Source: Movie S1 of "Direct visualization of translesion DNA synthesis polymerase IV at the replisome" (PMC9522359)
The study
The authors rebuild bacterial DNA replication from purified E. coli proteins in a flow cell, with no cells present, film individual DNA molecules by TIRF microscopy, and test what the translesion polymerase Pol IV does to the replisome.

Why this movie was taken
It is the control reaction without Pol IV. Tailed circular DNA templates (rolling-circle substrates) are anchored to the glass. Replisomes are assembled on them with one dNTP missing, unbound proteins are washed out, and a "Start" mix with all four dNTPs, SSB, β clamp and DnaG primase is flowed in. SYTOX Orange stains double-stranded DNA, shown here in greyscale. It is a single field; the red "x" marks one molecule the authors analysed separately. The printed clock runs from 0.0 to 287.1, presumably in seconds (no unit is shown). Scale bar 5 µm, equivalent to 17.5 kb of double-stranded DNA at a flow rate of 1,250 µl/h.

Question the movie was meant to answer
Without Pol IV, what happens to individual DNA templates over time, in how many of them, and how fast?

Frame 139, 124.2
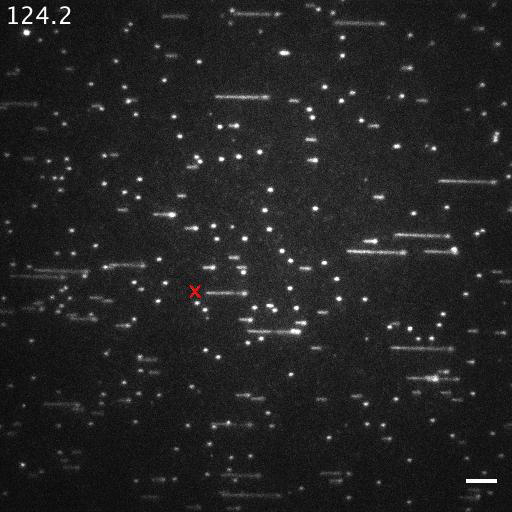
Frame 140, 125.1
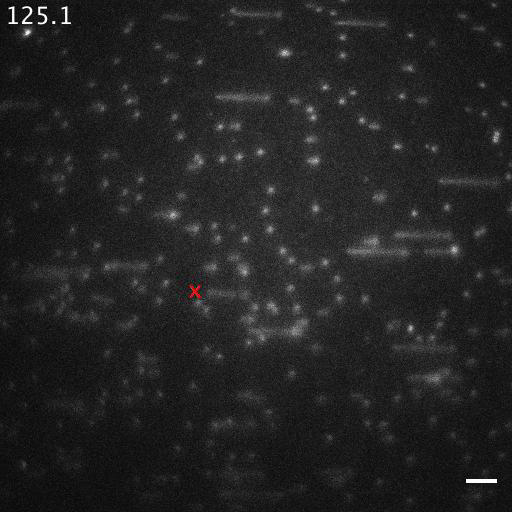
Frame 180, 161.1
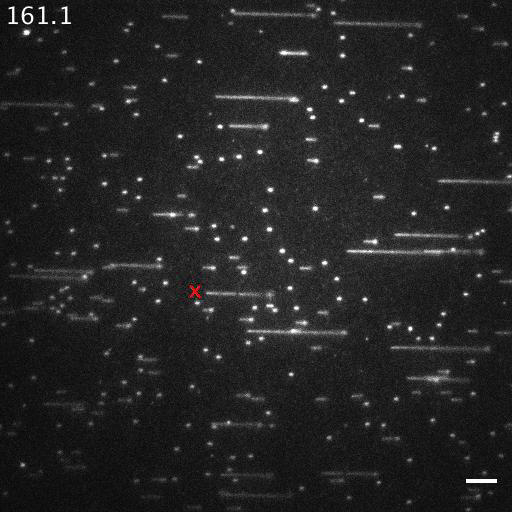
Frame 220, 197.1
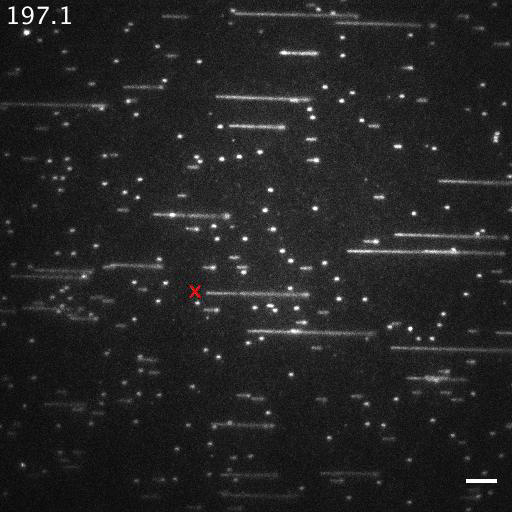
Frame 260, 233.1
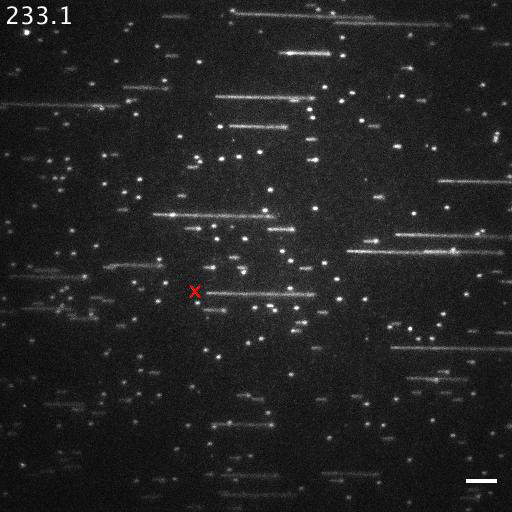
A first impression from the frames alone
A lagging-strand gap fills far behind a moving fork, while a gap on an arrested product stays open. Seen: the dim gap in the "x" tail keeps its distance from the anchor from about clock 108, then stains at about 179-185, when the circle is already many µm downstream. The lower-centre tail stops at about 158-171 and keeps its gap to the end. Established: SYTOX stains single-stranded DNA poorly, and free Pol III was washed out. Inference: the late filling needs a polymerase left behind on a clamp, or one still tethered to the replisome and returning to an old primer. Filling may depend on a living replisome. This rests on one molecule of each kind.

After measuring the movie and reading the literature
DNA gaps fill long after the copier passes
In a cell-free film of bacterial DNA copying, 10 of 15 dim gaps followed in the new DNA later took up stain, one of them when the copying machine was already about 38,000 letters further on, but whether this needs a machine that is still running could not be shown.

Untested, and needed for the mechanism: labelled SSB and Pol III, a chase without DnaG, and the direction of filling. The test of 'active versus arrested' could be run only on three arrested gaps and came out mixed.

As a replisome peels DNA off a rolling circle, the displaced strand is made double-stranded in pieces. SYTOX Orange shows the duplex, so an unfinished piece should look dim. The first reader saw one such gap, beside the red x, fill late and another, on a stopped molecule, stay open.

The x event is real. The gap is born at the fork near frame 121-125, about 5 µm from the anchor, stays at 0.26-0.5 of the neighbouring stain, and rises to about 0.8 near frame 206, when the moving fork is about 38 kb away. Movie S1B shows the same molecule doing this. Altogether 10 of 15 gaps followed regain stain, 9 of them behind forks judged to be moving, on 7 tails; in 6 of those 9 the fork is 15-38 kb on. They close at different times in different tails, so focus, gain and bleaching do not explain them. Closure is fast in 5, 11-13 s in 2, gradual in 2.

The contrast is weaker. The tail at y=474 stops and keeps its gap. But in sm04 a gap fills after arrest, gradually and beside a shifting bright end spot; in sm05, with some Pol IV, a gap stays open while the fork moves on; two shallow dips also persist behind moving forks. Pooled, hand-picked intervals favour moving forks (nominal P 0.008-0.05 by inclusion), yet stubborn gaps naturally pile up on old, stopped products. Dependence on a living fork is not shown.

The likeliest cause is late completion of Okazaki fragments by Pol III carried over from assembly, since Pol III* is absent from the Start mix. Some fitted steps are too fast for synthesis if taken literally, although noise-limited, so collapse or release of a tether remains possible (about 15%). The polymerase could also come from idle templates.

The source paper tracks tips; Figs 1-6 and S3 mark no gaps and the text passages found do not mention them. The nearest paper opened, PMC6486552, shows SSB-bound gaps left by pre-assembled replisomes; what is left as new is watching single gaps wait and then fill. Graham 2017 could not be opened, so priority is uncertain.

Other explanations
1. Focus, bleaching, display or dye fluctuation: about 5%. Against: same-frame flanks, flat controls, closures at different frames in different tails and not at the jumps at frames 118, 140, 290.
2. Overlapping molecules or stuck spots: true of the y=423 'end-spot gap'; under 5% for X. Possible for any single tail.
3. Gap vanishes without synthesis (ssDNA collapse, release of a tether or loop, end-spot glare, PSF limit): about 15%. For: very fast fitted steps in X, X@255 and y22, the residual dip in X, the end-spot shift in sm04. Against: y214, y22 and y13 end at 0.91-0.98.
4. Polymerase carried over from the lines or idle templates rather than the same replisome: about 30% as the source; cannot be separated here.
5. Filling needs a moving fork: about 20%. For: hand-picked intervals give 9 closures in 368 s moving versus 1 in 401 s arrested, nominal P 0.008; weaker with other inclusion rules, 0.05 (deep only) and 0.03 (shallow added). Against: only 3 arrested gaps; old stubborn gaps accumulate after arrest; the y423 fork was very slow when its gap closed (the automatic call put it as arrested at frame 159); sm04 fills after arrest; sm05 stays open behind a moving fork and was not in the rate comparison.

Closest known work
PMC6486552 (opened, passages), the nearest. E. coli rolling circle; pre-assembled replisomes leave SSB-marked gaps between Okazaki fragments because no polymerase is in solution; with free Pol III gaps fill before the fork has moved 500 nm. Same: gaps persist without free polymerase. Left as new: following single gaps in time with no added polymerase, where some wait up to about 75 s and then fill; there unbound proteins were washed out for imaging.
PMC5419744 (opened, passages): Pol III* left on product DNA behind the fork, including from a pre-assembled replisome. A possible source of late filling; filling itself not shown in the passages read.
PMC4041431 (opened, passages): ssDNA product does not bind a fluorescent intercalator. Supports dim = ssDNA.
PMC8085672 (opened, passages): review of Graham, Marians and Kowalczykowski 2017, independent stochastic polymerases.
Not readable: Graham 2017 itself (PMC5548433), the same kind of assay and the likeliest prior report; Georgescu 2011, seen only as a citation.

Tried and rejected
A uniform 'long wait then fast step': only 5 of 9 closures are fast, 2 intermediate, 2 gradual. The sm04 'step' at frame 356-360: a line fits equally well, so dropped. Reading y=423's end space as ssDNA: unrelated spot. Gap edges to tell filling direction: the X minimum drifts 1-2 px as the tail lengthens, ambiguous. Automatic gap and arrest detection gave false hits at overlaps, broken tails and tails leaving the field, so intervals were hand-curated. sm09 red/green kymographs too crowded.

